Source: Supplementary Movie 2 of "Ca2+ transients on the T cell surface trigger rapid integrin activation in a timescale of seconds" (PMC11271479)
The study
The authors express a calcium sensor on the outer face of the T cell membrane, and a reporter of the integrin αLβ2, in mouse T cells. They image these cells in isolation and inside skin blood vessels of living mice to study how T cells behave on the vessel wall.

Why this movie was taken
It follows sensor-expressing T cells in a skin venule. Splenic T cells from R26-LSL-CEPIAexternal; Itgal-LSL-Clover; Itgb2-LSL-mRuby2; CD4-Cre mice were injected into anaesthetised mice with imiquimod-induced psoriasis and filmed by two-photon microscopy. Top panel: CEPIAexternal Em450 (blue). Bottom panel: CEPIAexternal Em510 (green). The Em450/Em510 ratio is higher when calcium just outside the membrane is higher. The dashed lines are not explained; they probably mark the venule edges. Images were taken at 20 frames per second and play at 0.25× speed; the clock is in min:s. Scale bar 10 µm (printed "uM").

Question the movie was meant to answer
How do a T cell's movement and its two sensor signals behave over time in a skin venule?

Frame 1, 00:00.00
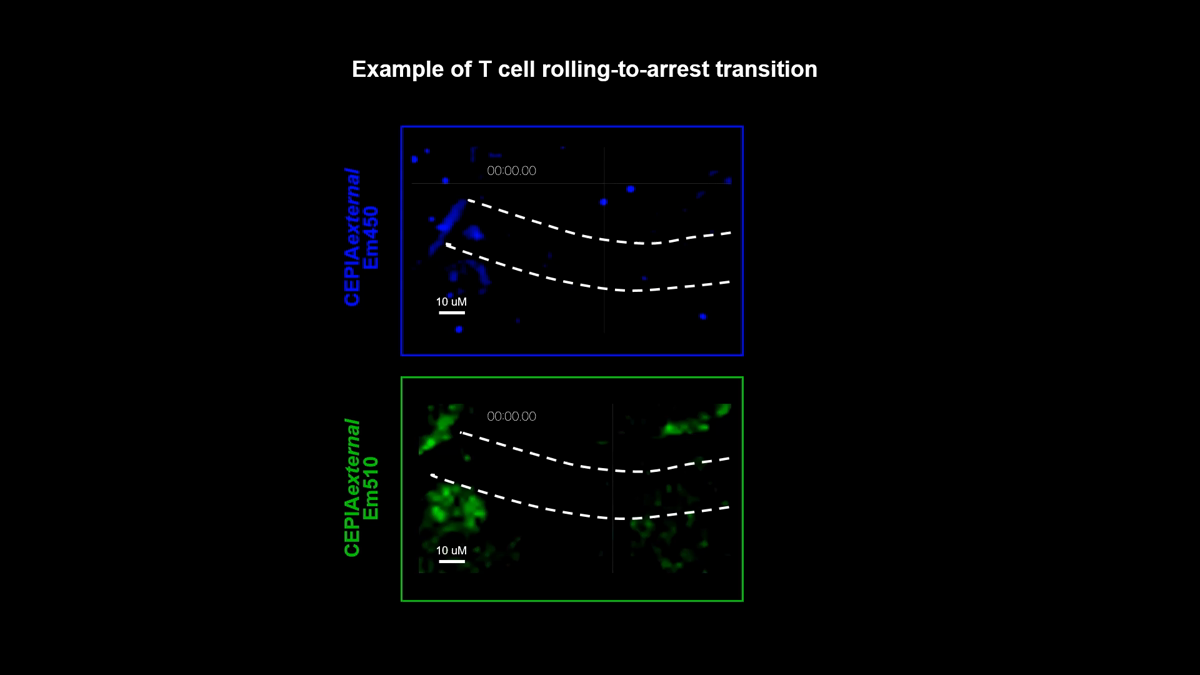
This is a postcapillary venule in psoriasis-like inflamed skin, where the endothelium recruits T cells from flowing blood. From other work, selectins tether T cells and let them roll as bonds form and break under shear. Intermediate-affinity αLβ2 (LFA-1) then slows rolling, and its high-affinity form is needed for firm adhesion (PMC8417109). LFA-1 grips ICAM-1 through a bound divalent cation. Simulations of its ligand-binding domain predict weaker ICAM-1 binding when calcium takes the place of magnesium (PMC5811549), so falling calcium just outside the membrane could favour adhesion. CEPIAexternal reads that calcium: more calcium raises Em450 relative to Em510. The αLβ2 reporter is not displayed here, though its Clover could add to Em510.

At the start, the venule is about 18-19 µm wide if the dashed lines are its walls, and most of its lumen holds no clear T cell. One compact Em450-positive body, about 5-6 µm across and so small-lymphocyte-sized, lies between the walls at one end. Only a faint speck of Em510 matches it, so it may be a T cell with a high ratio, or tissue signal. The larger irregular patches outside the walls are probably skin autofluorescence, and the tiny Em450 dots are too small to be T cells. A single frame cannot show rolling; movement must identify the cell.

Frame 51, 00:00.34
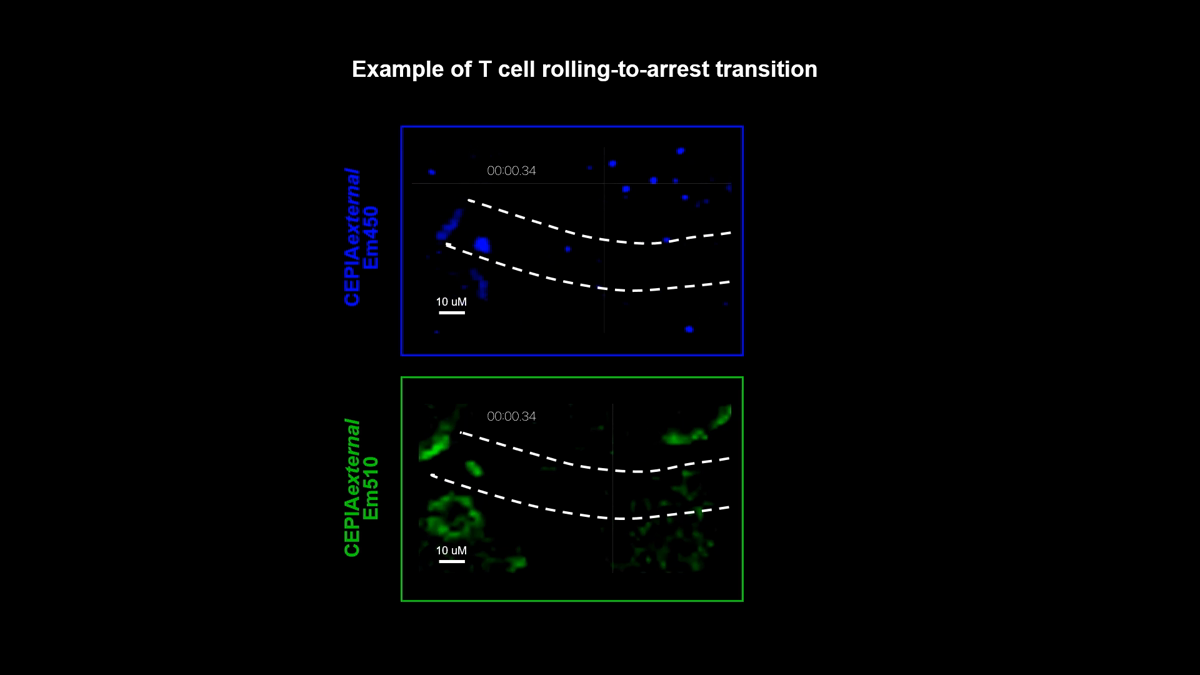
The compact body between the walls now behaves like a T cell rolling slowly on the endothelium. It moves about 5 µm in 0.34 s, but tissue outside the walls moves nearly 4 µm the same way across the vessel, so most of its shift toward one wall is carriage with the vessel bed. About 3 µm along the venule remains as the cell's own, roughly 9 µm/s. That suits adhesive rolling, probably on selectins, whose bonds would form at the leading side and break behind, braking the cell against shear. The cell has not arrested, so any LFA-1 grip on ICAM-1 is not yet holding.

The cell's two emissions rise very unequally: Em450 grows by less than half, while Em510 goes from a faint speck to a clear cell-shaped signal, several times stronger. Tissue Em510 does not brighten with it. Both emissions are collected from the same focal volume, so entry into focus should raise them together and does not readily explain this. A fall in surface calcium from a high starting ratio would. The display's dark cut-off exaggerates the rise of a weak signal, however, and Clover could add to Em510, so a calcium fall is a candidate rather than a measurement.

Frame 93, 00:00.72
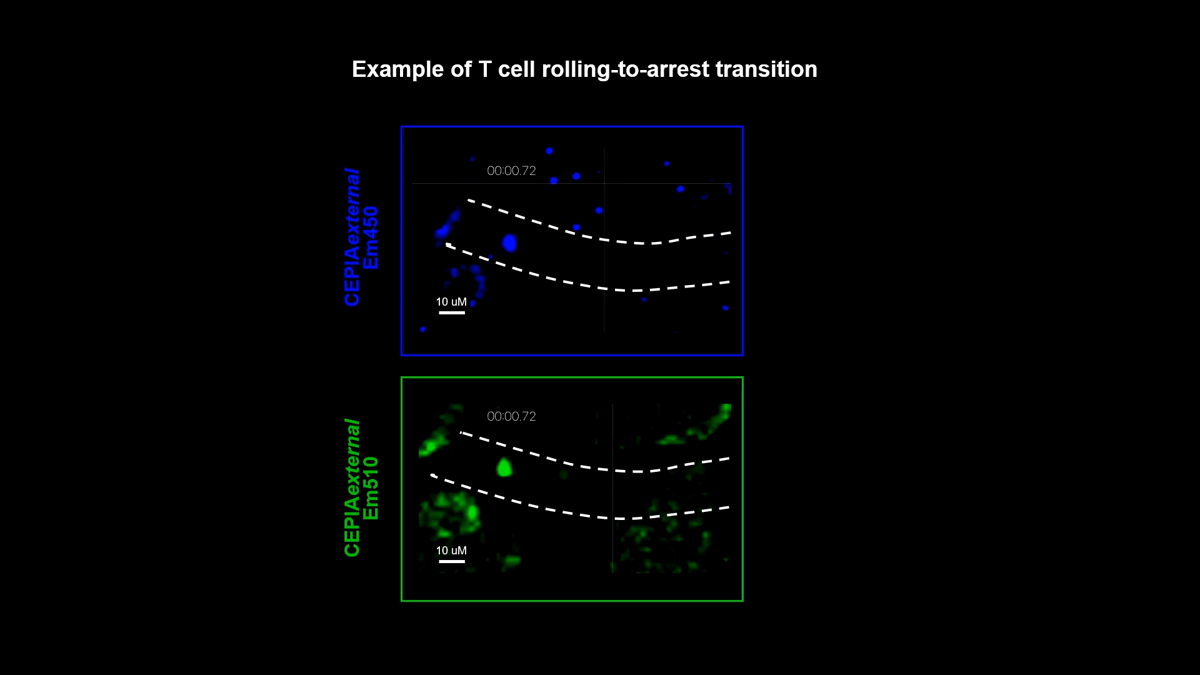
The T cell is still rolling and has sped up, not slowed: it covers about 10-11 µm along the venule in 0.38 s, roughly 28 µm/s. Its pace is uneven, dipping to about 15 µm/s midway before a surge to around 40 µm/s or more near 0.6-0.67 s. Such jerky travel is typical of selectin bonds forming and breaking, although the short sampling steps exaggerate it. Tissue outside the walls hardly moves meanwhile, so this travel is the cell's own. LFA-1 is evidently not yet holding the cell firmly.

The cell's Em510 signal nearly doubles by about 0.41 s and then stays high, while Em450 was already bright and changes little. This completes the rise begun before 0.34 s and lowers the apparent Em450/Em510 ratio, which fits less calcium at the cell surface. Both emissions now reach the top of their display range, and Clover could add to Em510, so the size of any calcium change cannot be read.

The cell's distance from either wall is uncertain, because the outlines are not aligned between panels and the cell may be rolling on endothelium above or below the focal plane.

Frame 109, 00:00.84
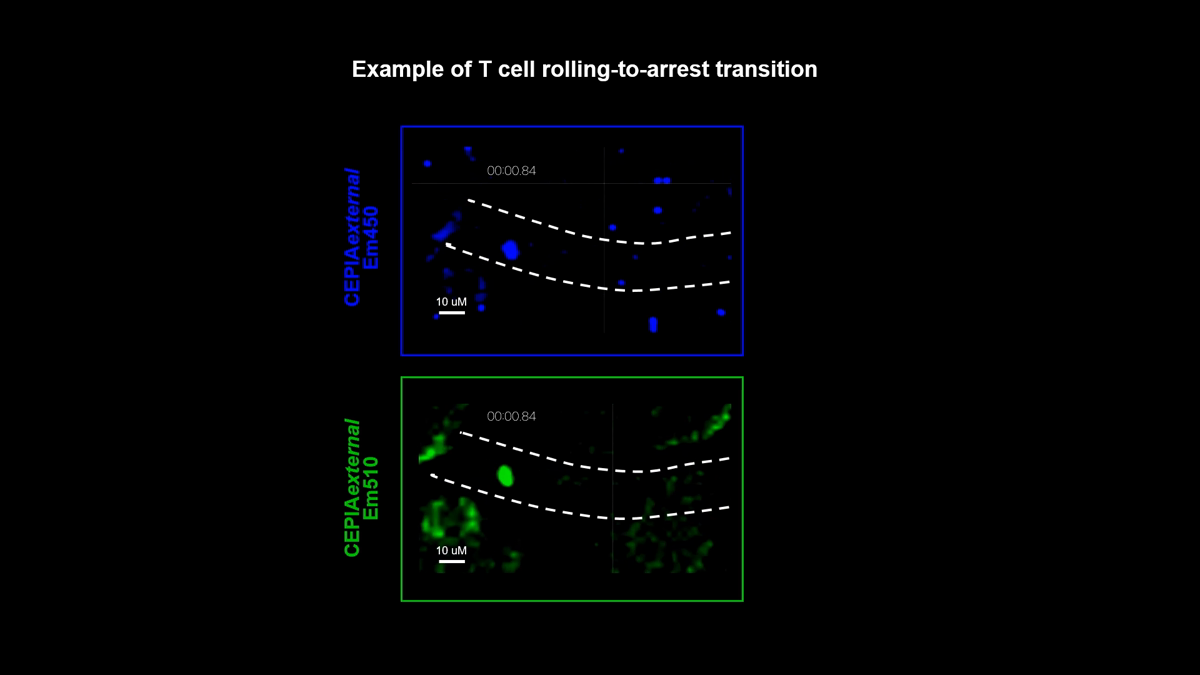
The T cell has braked sharply along the vessel: it advances only about 1 µm in 0.12 s, roughly 7-10 µm/s against about 28 µm/s over the previous interval. More bonds are probably holding it at once, whether selectin tethers lasting longer or LFA-1 beginning to engage ICAM-1. That is the expected prelude to arrest, but the cell also slowed and sped up again earlier, so this could be another rolling pause.

Most of its displacement, nearly 3 µm, runs across the vessel rather than downstream, and it agrees in both emissions. Tissue outside the walls shifts the same way by more than half as much, so breathing or pulse probably carries the cell; this is not evidence of movement to a new wall contact.

Em450 and Em510 both stay strong and rise slightly together. The small changes in outline are no larger than flicker, so the slowing comes with no readable change in surface calcium.

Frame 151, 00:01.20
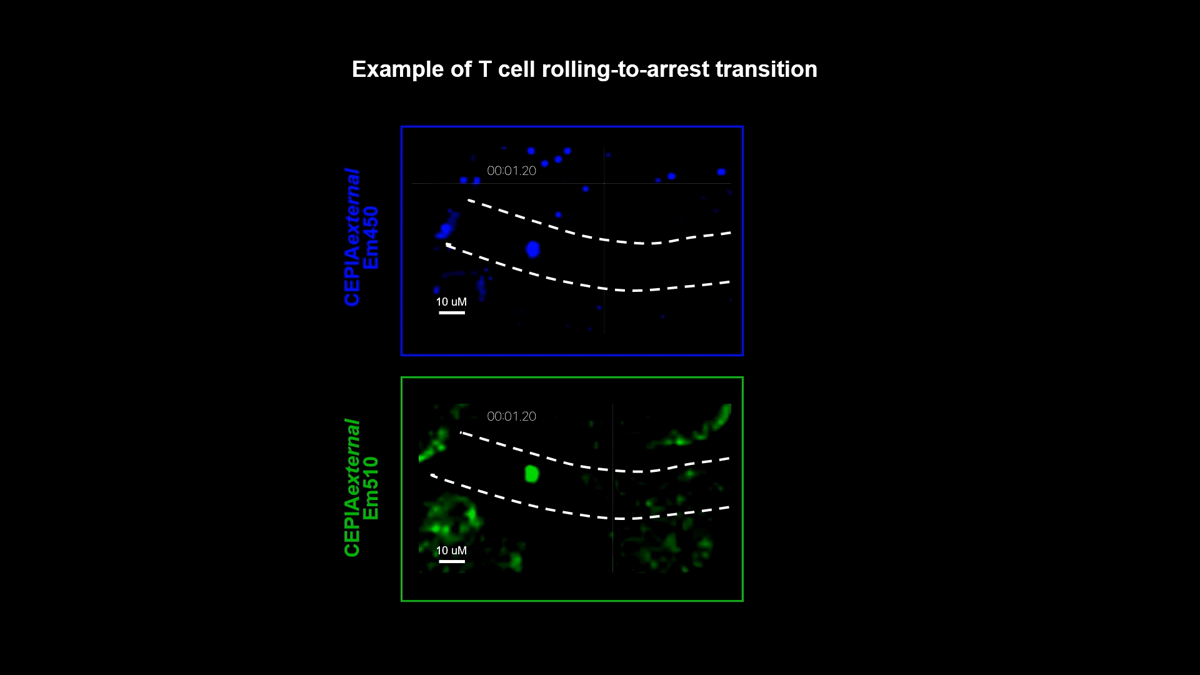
The T cell has resumed rolling, so the braking in my last note was a pause rather than the start of arrest. It travels about 8-9 µm along the venule in 0.36 s, averaging roughly 25 µm/s. It starts slowly, at roughly 10-16 µm/s, surges at about 30-40 µm/s between about 0.94 and 1.08 s, then eases to about 15-20 µm/s without stopping. Both emissions show this order. A cluster of load-bearing tethers probably let go and flow carried the cell until new ones caught it. LFA-1 may add brief, low-affinity grips, but none lasts.

The cell crosses the outlined lumen obliquely by about 2-3 µm without following either side wall, which would suit rolling on endothelium above or below the focal plane, though nearly 1 µm of this is tissue movement.

Em450 and Em510 both stay strong. The cell's outline becomes slightly smaller and rounder in both, more likely through focus or cell rotation than calcium, so surge and easing come with no readable ratio change.

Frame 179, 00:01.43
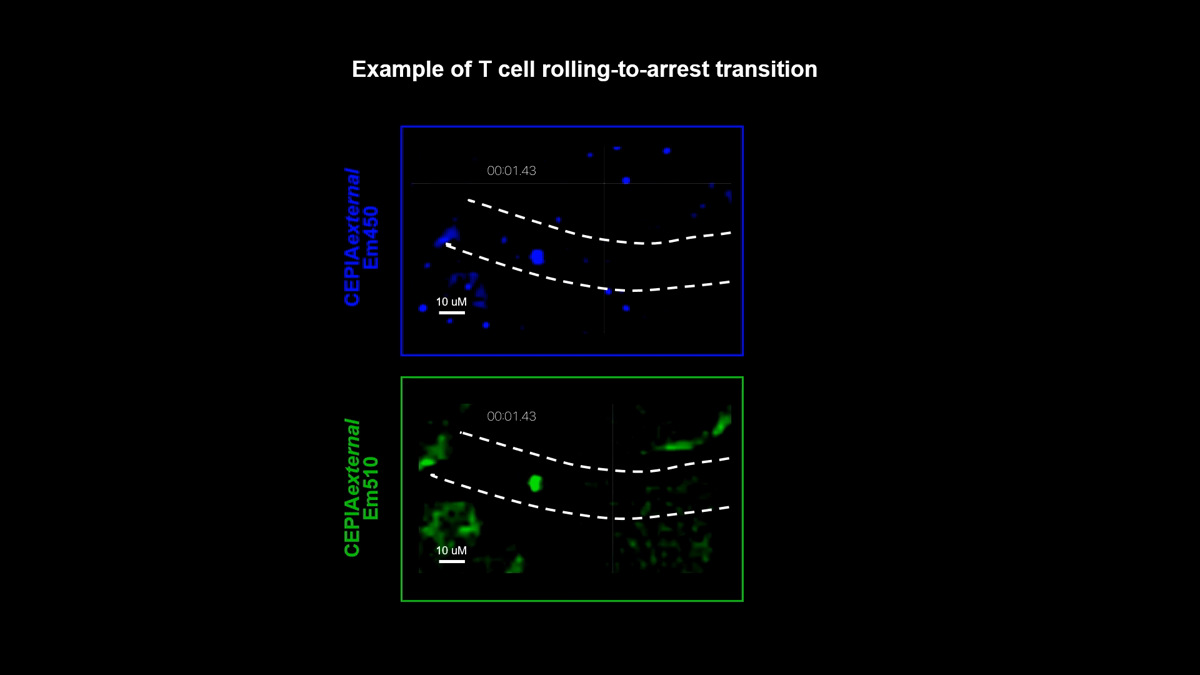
The T cell is braking again and, by the end, has almost stopped moving downstream. It covers about 2-3 µm along the venule in 0.23 s, roughly 10 µm/s on average. Nearly all of that comes before 1.34 s, at about 15-25 µm/s; in the last 0.09 s both emissions show no clear downstream progress. Enough bonds now seem to resist the drag of flow, perhaps LFA-1 on ICAM-1 adding to selectin tethers. A hold this short could still be a rolling pause like the one near 0.84 s.

The cell's late sideways shift of about 2 µm is probably not migration, because tissue outside the walls moves the same way. That also weakens my use of its earlier oblique crossing as evidence for which endothelial surface it was on.

Em450 and Em510 both remain strong, and the slight changes in outline are within flicker, so the braking shows no readable change in surface calcium.

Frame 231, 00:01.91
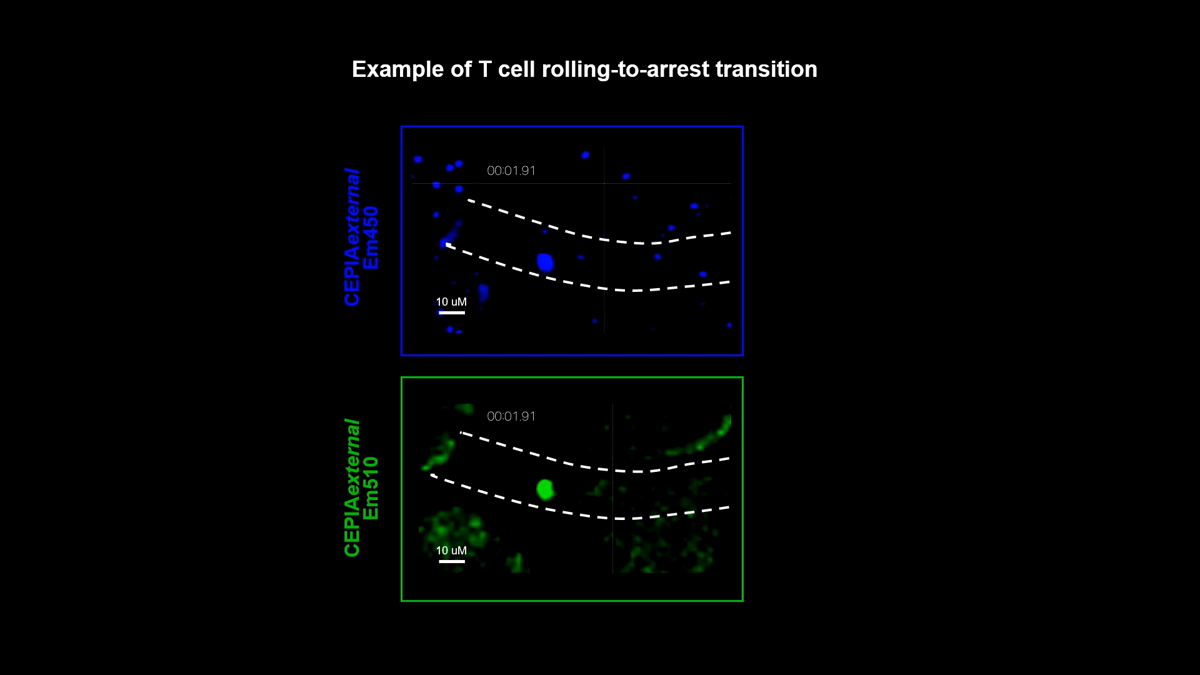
The T cell has gone from fast, jerky rolling to a slow creep, but it has not fully arrested. It appears to move about 3.5-4.5 µm along the venule in 0.48 s, but tissue outside drifts downstream by over 1 µm, leaving about 2-3 µm as the cell's own. That is roughly 4-6 µm/s, a fifth of its faster rolling speed. Most of that comes late: it barely advances up to 1.74 s, then slips on at about 7 µm/s. This slow phase outlasts the pause near 0.84 s and has no surge, so it looks less like one more brief catch. In other leukocytes, intermediate-affinity LFA-1 slows selectin rolling by binding ICAM-1 transiently (PMC8417109). That may be happening here, though denser selectin tethers or slacker local flow would look similar.

The cell ends slightly larger in both emissions, but its outline swells and shrinks repeatedly, so spreading on the endothelium is not established. Em450 and Em510 both stay strong, with no readable change in surface calcium accompanying the slowing.

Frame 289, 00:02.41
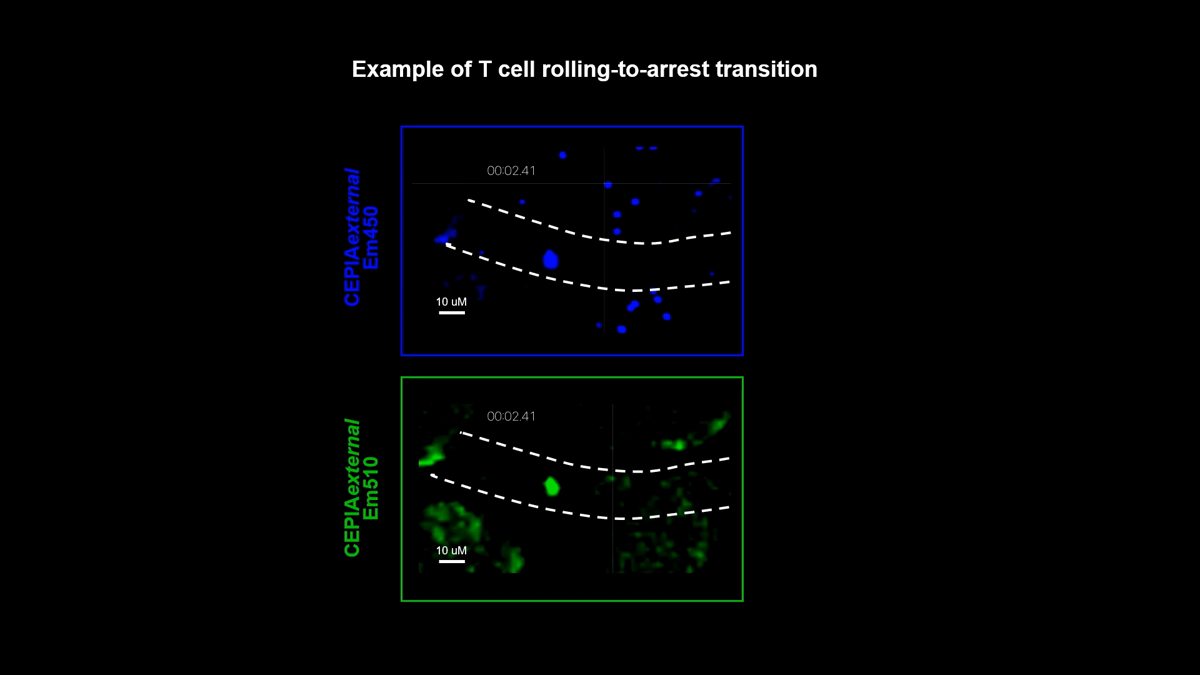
The T cell keeps creeping along the endothelium and still has not arrested. Against the outlined vessel it advances only about 2 µm in 0.50 s, but tissue outside the walls drifts back upstream meanwhile. Relative to that tissue the cell covers about 3-4 µm, roughly 6-7 µm/s, so it is not clearly slower than before. Part of this is the tail of the last slip; after about 2.0 s it steps on at about 5 µm/s with no surge. Loss of the catch-and-release jerks suggests that enough bonds now share the load for one breaking not to free the cell. LFA-1 engaging ICAM-1 with intermediate affinity would do this, though LFA-1 state is not shown and slower flow remains possible.

The small sideways shift is tissue motion, and a brief elongation across the vessel near 2.29 s does not persist, so the cell is not spreading. The two emissions begin to part: Em510 weakens by roughly a fifth while Em450 holds, raising the apparent ratio. That could mean calcium rising again at the surface, but frame-to-frame flicker is of similar size, so one such interval is suggestive only.

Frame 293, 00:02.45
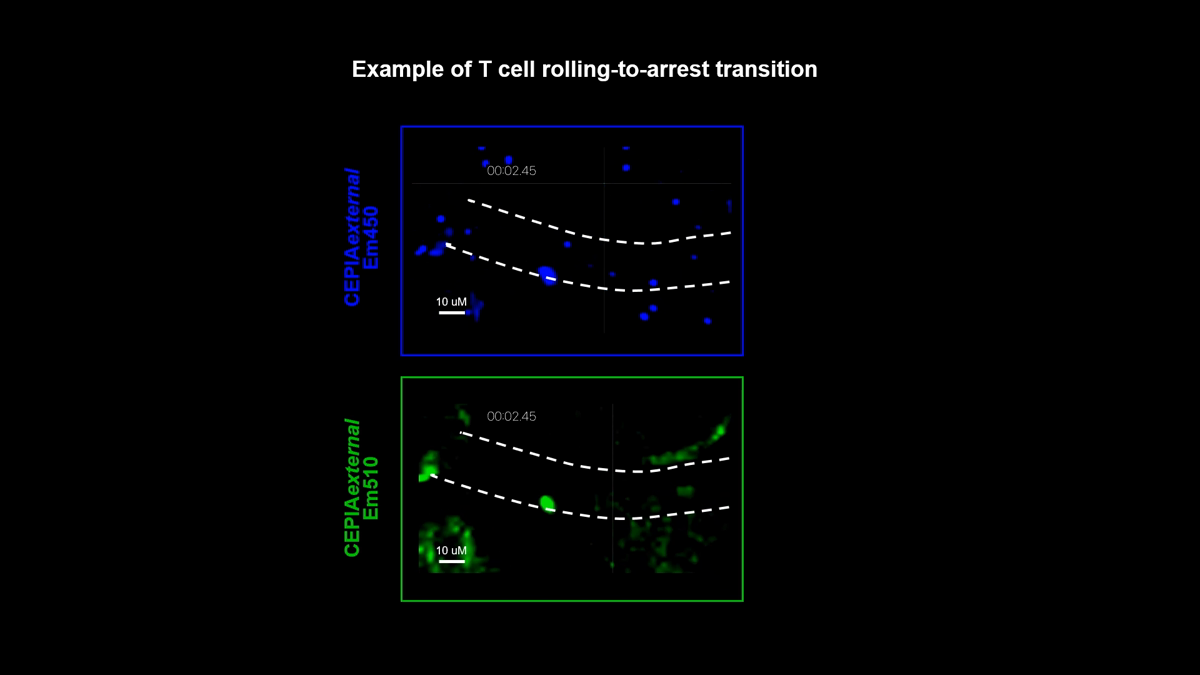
The T cell moves with the vessel bed as the whole tissue jolts, most likely from a breath or heartbeat in the anaesthetised mouse. In 0.04 s the cell shifts about 6 µm across the vessel in both emissions. Tissue patches outside the walls jump by a similar amount in the same direction, so little of this is the cell's own movement. The dashed lines stay fixed, so the cell's overlap with one of them is not a new contact with that wall.

Along the venule the cell makes no clear progress. Moving with the tissue fits a cell coupled to the vessel wall through several bonds, perhaps including LFA-1 on ICAM-1. However, 0.04 s is too short to tell a hold from the slow creep that came before, because a slow roller would move similarly.

The cell's tilted outline probably reflects motion during scanning, not spreading. Neither emission changes beyond flicker across the jolt.

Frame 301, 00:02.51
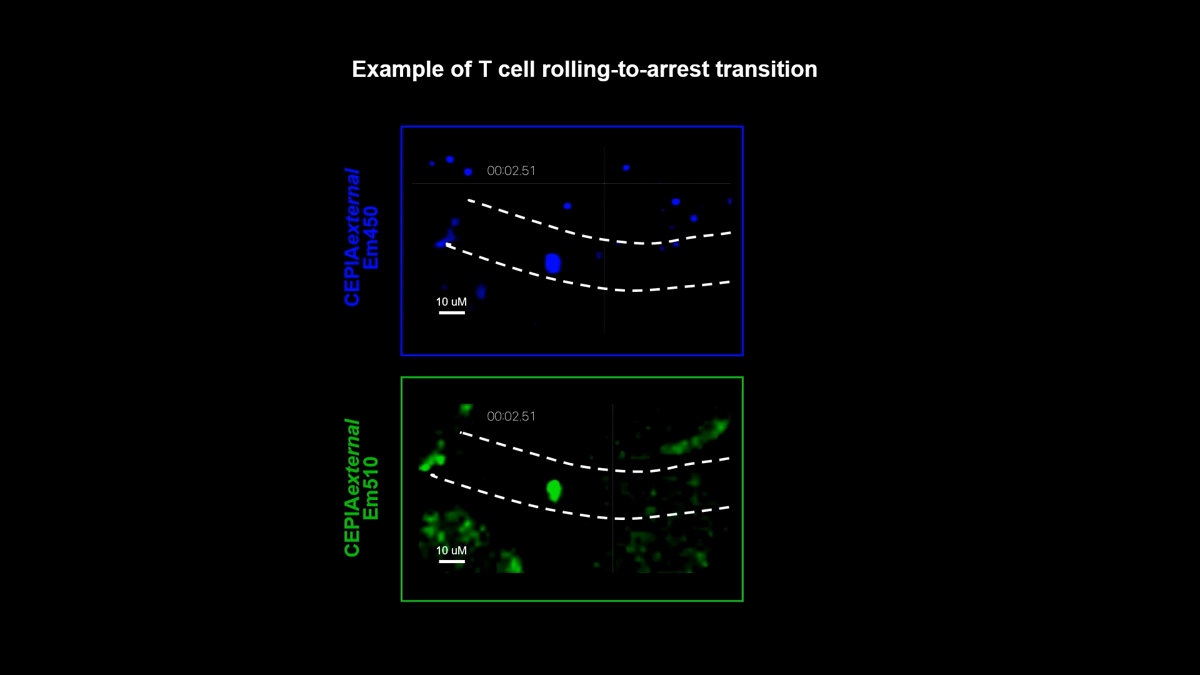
The T cell rides the tissue's recoil and stays coupled to the vessel wall. In 0.06 s it moves back about 5 µm across the vessel in both emissions, undoing most of the previous jolt. Tissue patches outside the walls rebound in the same direction by about 4 µm, as expected if a breath or heartbeat is relaxing. The cell's progress along the venule is about 1 µm at most, within the uncertainty left by this tissue motion.

Being carried both ways without a downstream surge suggests that several bonds hold it, perhaps including LFA-1 on ICAM-1. The authors label this a rolling-to-arrest transition, and the slowing since about 1.4 s fits its beginning, but the cell has been creeping rather than stationary.

The cell looks elongated across the vessel, along the recoil, so scan distortion is likelier than spreading. Both emissions brighten together here, with no readable change in surface calcium within this interval.

